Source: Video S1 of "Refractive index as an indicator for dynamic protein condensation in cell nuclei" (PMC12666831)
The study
The authors use ferritin-based synthetic proteins in living cultured human cells, and compare fluorescence with label-free refractive index (RI) mapping by holographic tomography as ways of following the state of proteins in the nucleus.

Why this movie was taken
It follows the two-component, light-controlled "Corelet" system. Cells were transfected with NLS-iLID-mCherry-ferritin (red) and FUS-EGFP-SspB (green); blue light (470 nm) makes iLID and SspB bind. Short exposures, mostly 30 s, were given repeatedly, with dark intervals; their times are not stated in this movie's caption. The single panel shows the whole field as an overlay: RI in grey, and the two fluorescence channels in red and green, yellow where both are present. Fluorescence is a single wide-field image and can saturate; RI is a slice of a 3D map. Highly refractive features in the cytoplasm are lipid droplets. The cell line (U2-OS or HFF-1) is not stated for this movie. There are 11 time points; the printed clock runs from 0 to 16 min. Scale bar 10 µm.

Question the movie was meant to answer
How do the fluorescence and the RI in the nuclei of transfected cells behave over repeated blue-light exposures, and do the two signals agree?

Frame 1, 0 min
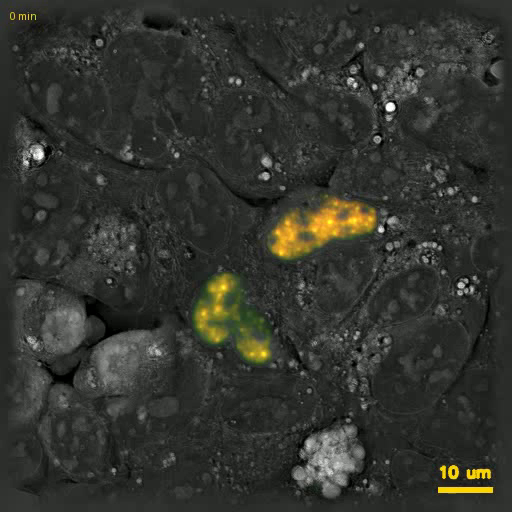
The system is a synthetic, light-switchable condensate inside living nuclei. Ferritin subunits assemble into 24-mer cores carrying iLID-mCherry, and an NLS directs them to the nucleus. Blue light uncages the SspB-binding peptide on iLID, so each core can collect many FUS-EGFP-SspB molecules, whose weak mutual attraction can then drive condensation. In the dark, iLID is known to recage within minutes or less, and the bonds should loosen. Fluorescence reports where the two constructs are, whereas RI reports total dry-mass density, so the experiment asks whether light-driven redistribution also makes the nucleus locally denser.

Two cells express strongly, and their nuclei are already heterogeneous: both constructs overlap in bright foci and patches, leaving dark gaps. The companion RI recording of these same cells shows dense nucleoli in those gaps and no droplet-like RI spots elsewhere, so the patches add no obvious local mass. The elongated nucleus expresses more of both constructs than the angled, two-lobed one. Dimmer regions keep slightly more EGFP relative to mCherry, so some FUS probably lies outside core-rich patches. This is not a strict dark-state baseline: the authors first used a 10 s illumination to find responding cells, and spontaneous clustering may add to it. Rounded, dense cells and a blebbed, probably dying cell suggest local stress unrelated to construct expression.

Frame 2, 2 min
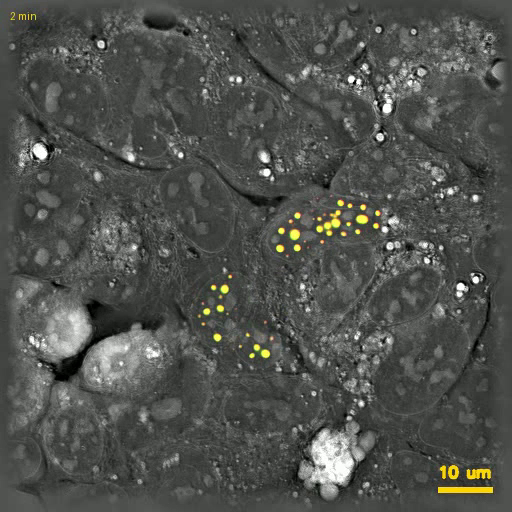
Both transfected nuclei have separated into dense droplets and a more dilute nucleoplasm after the first blue pulse, which the companion recording of these cells places between 0 and 2 min. Activated cores gather FUS-EGFP-SspB until the loaded assemblies condense. The patches have become discrete, round spots up to about 2 µm across carrying both constructs. Roundness suggests surface tension and liquid-like material. The overlay's cut-offs exaggerate depletion: the companion recording still shows both constructs between droplets. Many large droplets in the two-lobed nucleus sit where foci were before, so those clusters probably seeded growth.

RI responds at the same sites. Once the added fluorescence is separated out, essentially every droplet coincides with a compact spot of raised RI, and the companion RI map shows the same discs. Condensation therefore packs extra dry mass into the droplets rather than only sorting labelled molecules; by contrast, nuclear speckles and stress granules are nearly invisible in RI [PMC10140143]. Nucleoli, now clear in RI, match the earlier dark gaps, and the droplets lie mostly beside them, so the synthetic phase does not mix with nucleolar material. The general RI brightening also affects untransfected cells, so it is a display or focus effect; only the local spots report densification.

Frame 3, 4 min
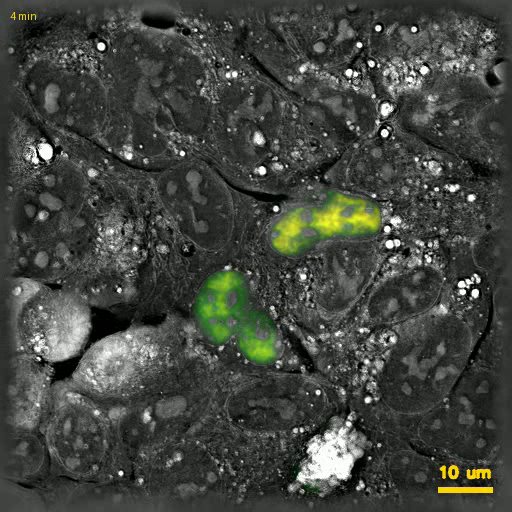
The condensates have dissolved and released both constructs into the nucleoplasm; no pulse is marked for this interval in the companion recording, so the cells were mainly in the dark. Once iLID recages, SspB unbinds, the cores lose their FUS coat, and FUS alone is probably too weakly attractive to hold a droplet together. No sharp-edged droplets remain in either transfected nucleus, so the material stayed reversible rather than hardening.

Mixing looks incomplete. In the two-lobed nucleus, the brightest patches, where mCherry overlaps EGFP, lie over the sites of the largest droplets, while EGFP extends to the nuclear edge. Ferritin 24-mers are large and probably spread through chromatin more slowly than free FUS-EGFP-SspB, though chromatin-poor regions could also retain them.

RI follows the dissolution. The compact spots of raised RI at the droplet sites have gone, leaving even nucleoplasm between the nucleoli, so the extra mass that had collected there has dispersed. The faint fluorescent patches have no RI counterpart, the first hint that the two signals part company during dispersal. Nucleoli persist as dense gaps in the fluorescence, so they exclude the constructs in the dispersed state too.

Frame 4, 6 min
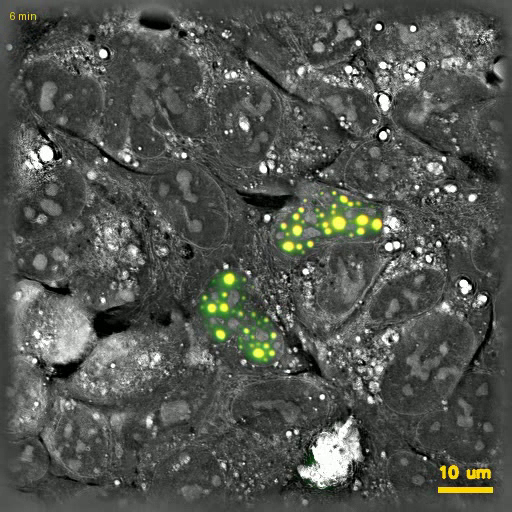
Both transfected nuclei condense a second time, after the blue pulse that the companion recording marks between 4 and 6 min. The cores and FUS have again gathered into round droplets carrying both constructs, so dispersal left them able to rebind. Several large droplets in the two-lobed nucleus arise within the patches that stayed core-rich at 4 min. This supports incomplete mixing: slowly spreading ferritin probably leaves a local excess that favours droplets in the same places, although fixed chromatin-poor pockets would give the same pattern.

An EGFP haze remains between droplets, especially around the larger ones in this nucleus. It could be FUS-EGFP-SspB beyond the cores' binding capacity, or simply out-of-focus glare in the wide-field image.

RI rises again inside the droplets of both nuclei, to a level between nucleoplasm and nucleoli, so fluorescence and RI agree that a dense phase has re-formed. The nucleoplasm between droplets shows no obvious RI change, which fits a redistribution of mass rather than a net gain by the nucleus. Nucleoli again exclude the droplets and keep their recognisable RI contrast.

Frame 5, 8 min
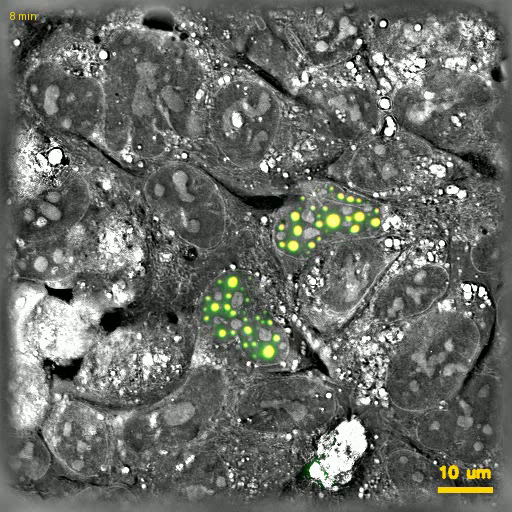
Both transfected nuclei stay condensed, in contrast to the dissolution between 2 and 4 min, because a further pulse, marked between 6 and 8 min in the companion recording, renewed the iLID–SspB bonds. Most large droplets keep their places relative to the nucleoli, so they probably persisted, although dissolution and regrowth at the same sites between frames cannot be excluded.

The droplets still remodel. In the two-lobed nucleus, two neighbours at the far end of the lower lobe give way to one larger droplet near their former midpoint, which suggests fusion, though exchange through the nucleoplasm could also do it. A droplet near the bend has enlarged. EGFP haze is weaker between droplets, probably because more FUS has joined the dense phase or the out-of-focus glare has fallen.

RI stays raised inside the droplets, including the enlarged one, but the droplets remain less dense than the nucleoli. Nuclear envelopes and nucleoli are sharper in untransfected cells too, and rounded cells and granular cytoplasm brighten strongly, so a shifted RI plane or scaling explains the general brightening; the local excess at the droplets is the part specific to the Corelets.

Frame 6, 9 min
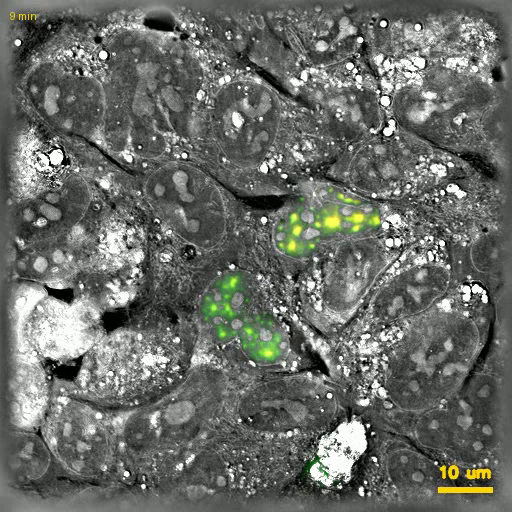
The condensates in both transfected nuclei are now coming apart, a second dissolution in an interval without a marked pulse. As iLID recages and SspB unbinds, the cores lose the FUS valency that held the dense phase together. The round droplets have become irregular, soft-edged patches, as expected when surface tension is lost and the contents spread through the chromatin between nucleoli.

EGFP reaches well beyond the bright patch centres, where mCherry still overlaps it. The largest former droplets leave the brightest remnants, while many small ones have faded or blurred together. In the companion recording, EGFP keeps about a third of its local excess at the droplet sites and mCherry somewhat more, which fits FUS leaving ahead of the bulky cores. The elongated nucleus retains more than the two-lobed one.

RI and fluorescence now diverge. Most of the local RI excess has vanished from the droplet sites, while fluorescence still marks them. The dense phase has therefore largely gone, and the lingering patches probably hold too few cores and too little FUS to raise total mass measurably; out-of-focus light in the wide-field image adds to their persistence. Nucleoli still exclude both constructs and keep their RI contrast.

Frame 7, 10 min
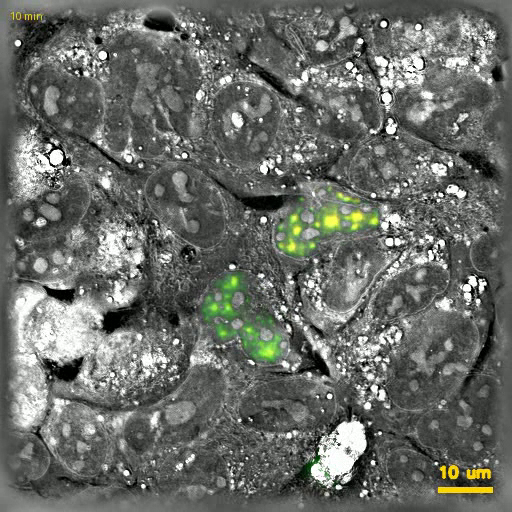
The condensates keep dispersing, but the system has moved from rapid breakdown to slower mixing. No sharp new droplets form, and no pulse is marked for this minute. In the two-lobed nucleus, EGFP fills more of the space between nucleoli, and the small remnants have dimmed and merged into this haze. The largest former droplets persist as broad, soft patches where mCherry still overlaps EGFP. This fits early iLID–SspB unbinding, followed by slow spreading of ferritin cores through crowded chromatin.

The elongated, brighter nucleus also blurs, yet keeps stronger patches in nearly the same places. Its higher expression of both constructs may slow dispersal, though glare and saturation are stronger there too.

At these patches RI is flat, level with the rest of the nucleoplasm, while the nucleoli keep their RI contrast. By the mass measure the dense phase has dissolved; by fluorescence it has only partly done so. Lipid droplets and granules shift in neighbouring untransfected cells, so the cytoplasmic changes in RI reflect ordinary organelle movement or small focus differences rather than the Corelet cycle.

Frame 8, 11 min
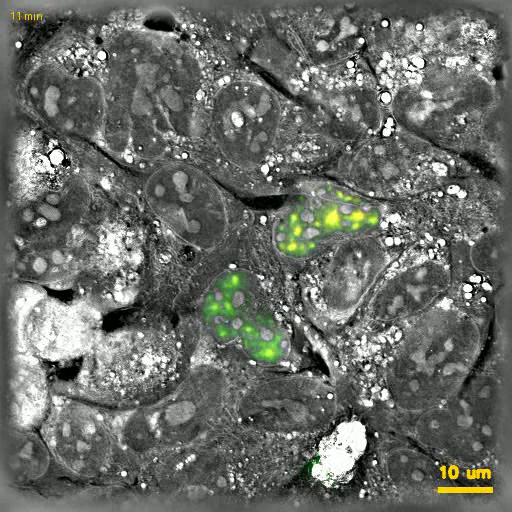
The condensates have barely changed over this minute: the fast dissolution is over, and both transfected nuclei hold a partly mixed state. The soft patches keep their positions between nucleoli, with mCherry still overlapping EGFP at the brightest ones, and EGFP haze persists between them. No round, sharp-edged droplets re-form, so there is no sign of an effective new blue pulse.

This plateau weakens my earlier emphasis on slow core spreading. Even if a ferritin core diffused at only about 0.1 µm²/s (a rough guess), it should cross a 1–2 µm patch well within a minute. Something probably retains the cores: residual bonds between cores, chromatin-poor pockets, or weak iLID reactivation by EGFP excitation at each image. Saturation is not the main reason, because the less saturated companion images show the same plateau. Mixing is also less complete than it was at 4 min, so the second dispersal has left more material in place than the first.

RI remains flat at the patches, so what lingers adds little detectable mass. Nucleoli keep their shape and RI contrast. Lipid droplets rearrange in neighbouring untransfected cells, as ordinary organelle traffic would.

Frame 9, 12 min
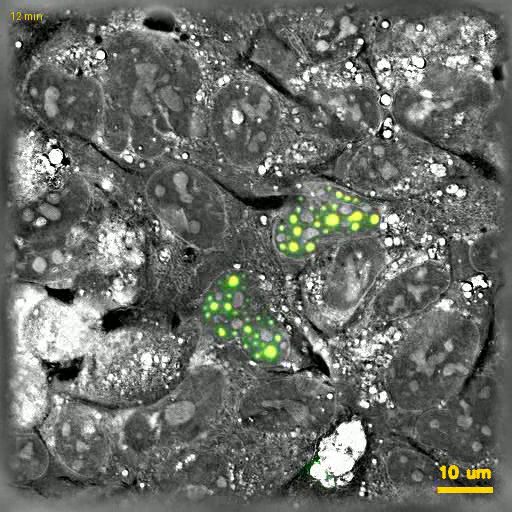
The cores and FUS condense a third time, after the blue pulse that the companion recording marks between 11 and 12 min. Droplets sharpen in both transfected cells together, which points to the shared light rather than to either cell's own state. FUS-EGFP-SspB probably rebinds freshly uncaged iLID quickly, and the loaded cores then need to travel little. Each broad patch rounds up almost in place, and in the elongated nucleus a continuous band near the nuclear edge splits into separate droplets. Small droplets also appear within the former haze between nucleoli.

The return of large droplets to retained patches supports spatial memory, without separating leftover core clusters from chromatin-poor pockets. EGFP haze around the droplets could be unbound FUS or out-of-focus glare.

RI answers within the same minute: spots of raised RI reappear in the droplets, from a flat nucleoplasm. Because the fluorescence was already patchy there, RI makes the sharper switch between dispersed and condensed. Condensation itself is as strong as before in both signals, even though the preceding dispersal of fluorescence was incomplete. Nucleoli still exclude the droplets and keep their RI contrast.

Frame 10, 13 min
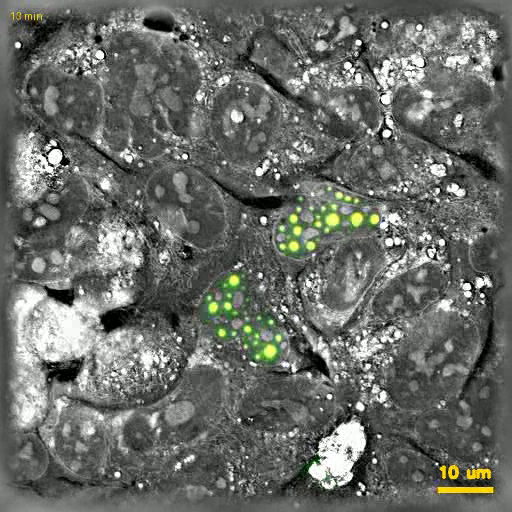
The condensates stay intact this minute and begin to coarsen, which shows that the re-formed phase is still liquid after three cycles. In the elongated nucleus, an elongated, lumpy droplet and the round one touching it give way to a single, larger, round droplet between their former positions. Contact and the intermediate position favour fusion, with surface tension rounding the product within about a minute, over slow transfer of material through the nucleoplasm. In the two-lobed nucleus, one droplet also enlarges and shifts slightly, perhaps by absorbing a close neighbour.

Most other droplets hold their places, including a row of small ones near the nuclear edge that stay close but separate. Chromatin between them probably limits contact, so fusion occurs mainly where droplets already touch.

No new pulse is marked for this minute, so bonds made by the recent pulse must still suffice. The contrast with the breakdown between 8 and 9 min probably reflects how long each image followed its pulse. RI stays raised inside the droplets, so their extra mass is held as well as their label. Nucleoli keep their RI contrast.

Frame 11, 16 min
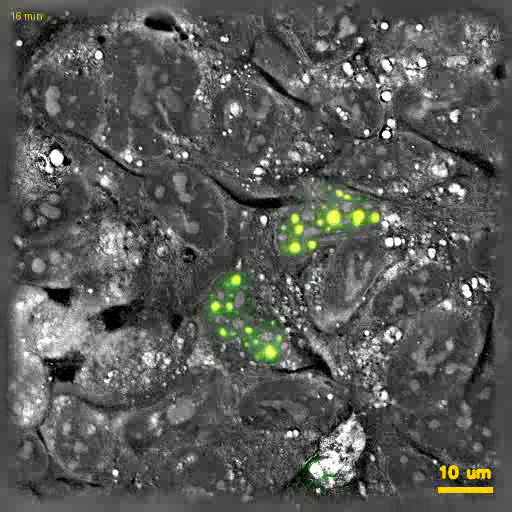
The condensates are dispersing a third time in both transfected nuclei, more so in the two-lobed one. No pulse is marked since before 12 min, so iLID has had over three minutes to recage and release FUS. The largest droplet of the two-lobed nucleus, at the far end of the lower lobe, has become a bright centre in a diffuse patch, and EGFP haze has spread between droplets. In the elongated, brighter nucleus the large remnants, including the recently fused one, keep their places while several small ones fade. Small droplets should empty first. EGFP has fallen much further than mCherry at the large sites of the elongated nucleus, again as if FUS left ahead of the cores.

The fluorescence is nevertheless patchier than at 4 min, after a longer dark time, so successive dispersals have become less complete even though each condensation was full.

RI in the companion map has lost most, but not all, of its excess at the droplet sites, while nucleoli keep theirs and still exclude the constructs. The general fall in RI contrast also affects untransfected and rounded cells, so only the local loss reports the Corelets. RI therefore cycled with condensation too; the two signals differ mainly in how much remains during dispersal.

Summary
Corelets let blue light control protein valency. Nuclear ferritin cores carry iLID-mCherry; illuminated iLID binds FUS-EGFP-SspB, and the FUS-coated cores attract one another enough to condense. In the dark, iLID recages and the coat falls off. The companion recording of these same cells marks four 30 s pulses: before the 2, 6, 8 and 12 min images.

At 0 min both transfected nuclei held patchy, overlapping constructs. Round droplets stood out by 2 min, dispersed by 4 min, re-formed by 6 min and persisted at 8 min after a renewing pulse. They were breaking up at 9 min, and partly mixed patches remained at 10–11 min. A third condensation appeared at 12 min, and one pair of touching droplets apparently fused by 13 min, which supports a liquid state. By 16 min the droplets were dispersing again, more in the two-lobed nucleus than in the brighter, elongated one. Nucleoli excluded the constructs throughout. Condensation was fully repeatable, but fluorescence dispersed less completely after the later pulses than at 4 min.

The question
The two signals agree on when condensates exist. Once RI is separated from the added fluorescence, the droplets carry raised RI at 2, 6, 8, 12 and 13 min, lying between nucleoplasm and nucleoli in most frames, and the companion RI map of the same cells shows the same discs. Condensation thus concentrates dry mass as well as label.

They disagree about dispersal. RI is flat at the former droplet sites at 4, 10 and 11 min, mostly flat at 9 min, and largely reduced at 16 min. Fluorescence keeps soft patches at 9–11 and 16 min: about a fifth to two fifths of EGFP's local excess, and often more of mCherry's. RI therefore switches more sharply, whereas fluorescence shows hysteresis. Residual core clusters probably hold too little mass to see in RI, and wide-field glare and saturation lengthen the fluorescent tail; a small RI remainder could also lie below the noise. Larger RI shifts across the whole field, seen in untransfected cells too, reflect focus or scaling.

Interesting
1. Droplets return to similar places across cycles (6, 8, 12 min). Residual core clusters or chromatin-poor pockets could provide this memory. I am fairly sure of the pattern but not its cause. Longer dark intervals, with chromatin labelled, would help: leftover clusters should lose the memory, whereas fixed pockets should keep it.

2. Fluorescence stalls in a partly mixed state at 10–11 min, while RI is flat. Bonds between cores, chromatin trapping or iLID reactivation by EGFP excitation could retain material. I am fairly sure of the stall, because less saturated images show it too. Imaging mCherry alone in the dark, plus FRAP of each construct and confocal sections, would separate these from glare.

3. The elongated nucleus retains more fluorescence than the two-lobed one at 9–11 and 16 min. It expresses more of both constructs, with no higher mCherry-to-EGFP ratio, so total expression is a likelier cause than core excess. My confidence is low with two cells. Dissolution times across many cells, against calibrated construct levels, would test it.

